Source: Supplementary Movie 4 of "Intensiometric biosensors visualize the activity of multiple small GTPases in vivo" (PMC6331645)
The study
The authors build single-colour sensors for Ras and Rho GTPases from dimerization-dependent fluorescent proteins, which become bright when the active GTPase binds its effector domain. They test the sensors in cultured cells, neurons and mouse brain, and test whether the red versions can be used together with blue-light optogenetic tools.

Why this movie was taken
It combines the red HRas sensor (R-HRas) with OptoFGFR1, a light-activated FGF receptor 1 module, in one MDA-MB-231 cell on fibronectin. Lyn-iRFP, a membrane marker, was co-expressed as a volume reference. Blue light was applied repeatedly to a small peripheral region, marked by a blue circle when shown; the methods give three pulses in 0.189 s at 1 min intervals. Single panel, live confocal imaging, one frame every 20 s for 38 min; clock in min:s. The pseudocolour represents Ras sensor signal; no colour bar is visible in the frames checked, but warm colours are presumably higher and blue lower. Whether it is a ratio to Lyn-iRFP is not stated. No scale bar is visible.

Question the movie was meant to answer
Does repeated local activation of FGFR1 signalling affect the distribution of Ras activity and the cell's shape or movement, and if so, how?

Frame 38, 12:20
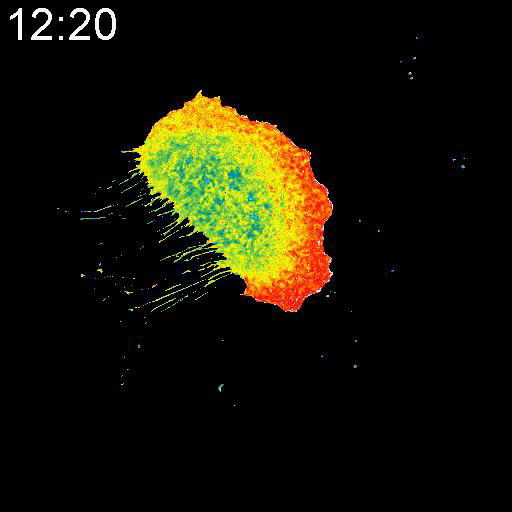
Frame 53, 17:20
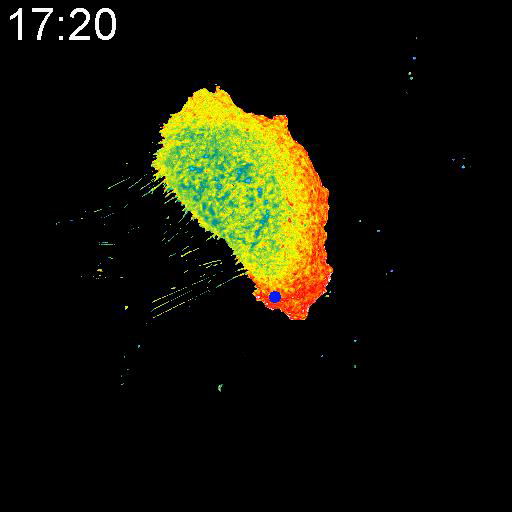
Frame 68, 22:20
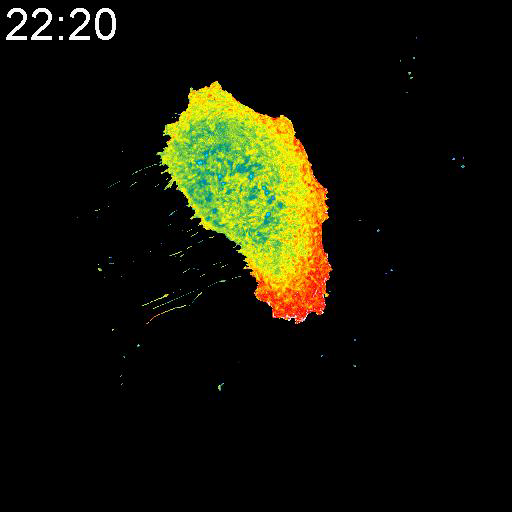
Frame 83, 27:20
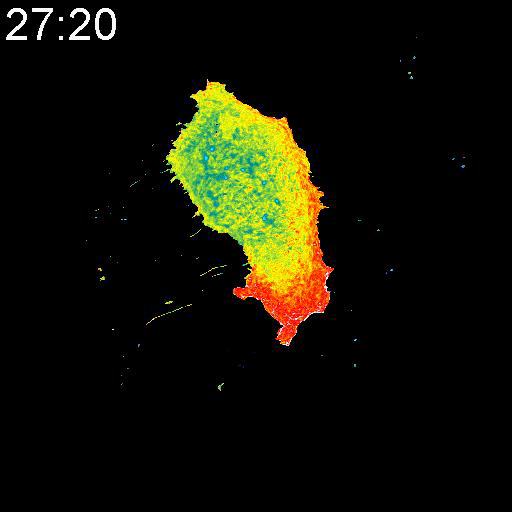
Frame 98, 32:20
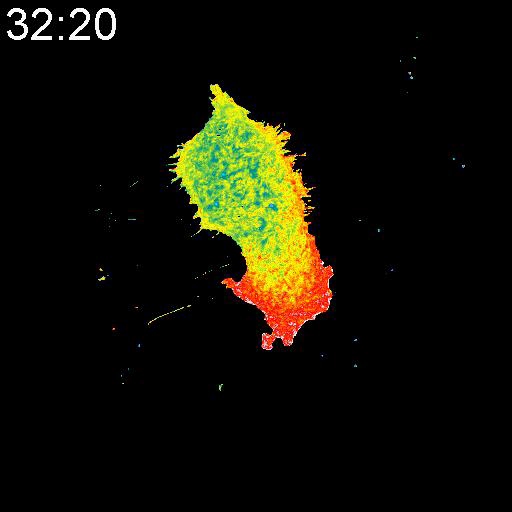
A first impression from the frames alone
Ras activity collapses along the unlit old front while the lit lobe keeps it and later gains more. Seen: at 12:20-13:00 R-HRas is high along the whole front. By 22:20 the high band away from the lobe has thinned, and by 27:20-32:20 the lobe is uniformly high and partly at the top of the display. Known: FGFR1 can load Ras through SOS, but local activation alone does not predict loss elsewhere. Inference: the two regions may compete for a limited activator or membrane pool, or the lobe may raise inhibition at a distance. Spontaneous repolarisation, or thinning of the old front, remains possible because one cell was filmed and ratio normalisation is not stated.

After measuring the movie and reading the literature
Old cell front loses Ras; lit lobe keeps it
In the one cell filmed, the signalling protein Ras faded along the old front while a corner that was repeatedly lit kept it, but the one comparable unlit cell in the same paper makes a similar shift by itself, so nothing here shows that the light caused the fading.

One cell was filmed, with no light-off or mutant version, so the cause of the loss cannot be settled here.

What is seen. The cell starts with a broad Ras-high front on its top and right. Light is first marked at 2:00 near the lower end of that front; the spot is moved at 13:20 and about 29:00. Supplementary Fig. 9g shows the display is R-HRas over Lyn-iRFP, 0-1.5, so I decoded colour to ratio. The old front stays near 1.22 until 12 min, then falls to 1.08 by 22 min and 1.01 by 32 min. The upper Ras-high area falls between frames 38 and 69 at four of four thresholds, about 5-fold at the lowest and almost completely at the highest. The edge stalls near 14-15 min and retracts clearly only from about 25 min.

The claimed gain needs narrowing. The lobe's mean is 1.22, 1.155, then 1.20: kept, not raised. Its Ras-high area and brightest tip pixels grow, mainly after 22 min. During the steepest distant loss the lobe dips too. Against this, the lobe does rise slightly relative to the cell body, so sharing of a limited pool is not excluded. Frame 40 to 41 is a seam: a 4.4 SD one-step drop in the whole cell, just when the spot moved. It sharpens the apparent onset, but the decline continues afterwards.

The comparison. In Movie 3, one unlit migrating cell of one opened, all four top and top-left sectors lose HRas while the right keeps or gains it; one sector loses it without net retraction. Rac1 shifts alike. This control is imperfect: another cell, mostly with retraction, a falling whole-cell ratio, and a clock that disagrees with Fig. 1h. It shows that a similar pattern can arise without light, not that rates match. In the lit cell no rise at the spot or after pulses was found, though saturation could hide it.

Inference. I favour ordinary front consolidation, perhaps biased by light, at about 65%. Competition for a pool and long-range inhibition are untested.

Known. The paper concludes only that this cell migrates to the light along its Ras gradient, but for neurons it reports Ras attenuation in unlit neurites and proposes limited pools. Competing fronts, and receptor light that merely biases an autonomous choice, are published in neutrophil-like cells. What remains new is one cell's HRas timing. Unlit and D387A migrating cells, light switched off mid-turn, and raw channels across the spot moves would decide.

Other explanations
1. Competition for a limited activator or membrane pool (first reader), about 15%, and it could also be the mechanism of spontaneous consolidation. For: lobe/body rises as front/body falls; in unlit Movie 3 the right sector rises while the top falls; the paper proposes limited pools for neurites. Against: in the lit cell absolute lobe values dip during the steepest loss, areas change together, and the lobe area gain comes about 10 min later. Untested.
2. Long-range inhibition caused by the lit lobe (tension or another inhibitor), about 10-15%. For: loss spreads from the far side and speeds up after the spot moved into the lobe. Against: 1 of 1 unlit cell also does it; the acceleration sits on a seam. Untested.
3. Stalling and thinning of the old lamella: a contributor. The high band narrows from the start and the edge stalls at about 14-15 min. Thinning alone is weak because the signal is an iRFP ratio and the outer 6 px fall.
4. Acquisition artefact: contributes to the step at 40>41 (front6 1.255 to 1.195), not to the later decline. Bleaching alone is weak: body ratio 0.81 to 0.74 over 8-24 min then partly recovers while the front keeps falling. Denoising (Safir, space-time) is in the Methods; use here is not stated.

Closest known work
Nearest: PMC6331645 (source, opened): lit neurites gain Ras, unlit neurites lose it and shrink, competition proposed (OptoTrkB, three neurites of one neuron in Supp. Fig. 12c). Same sensor and idea; differs in receptor and cell type. 
PMC10150694 (passages opened): competing fronts in neutrophil-like cells; Cdc42 declines at both fronts, light on a receptor only biases an autonomous choice, and unlit cells show the same winner and loser signals. Differs in GTPase and confinement. 
PMC10553818 (passages opened): local opto-PI3K steers neutrophil-like cells; two spots give mutually exclusive Rac, with long-range inhibition lost in latrunculin. Differs in GTPase and has the proper tests. 
PMC4179493 (abstract only): off-axis Rac1 dampened in mesenchymal migration. PMC6220176, PMC10363612 (abstracts only): related optogenetic protrusion work. 
Left as new: only the observation, in one MDA-MB-231 cell, that HRas on an old front falls minutes before that edge retracts while an FGFR1-lit lobe keeps it.

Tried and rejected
Duplicate frames: none near zero difference. Saturation: 2-7% of pixels >1.35. Threshold choice: four thresholds agree in direction, from about 5-fold to near-total loss. Debris drift check failed because my window missed the particle; debris looks stationary by eye. Pulse-triggered response: none at spot or lobe, but no positive control in this movie. One-break fit (frame 24) is model-dependent and does not match the visible change at frame 41, so no onset time is claimed. The jump of the spot trace at frame 41 is the region being moved. Moving-centroid sectors in Movie 3 could mix position with activity; repeated with a fixed centre, same direction.

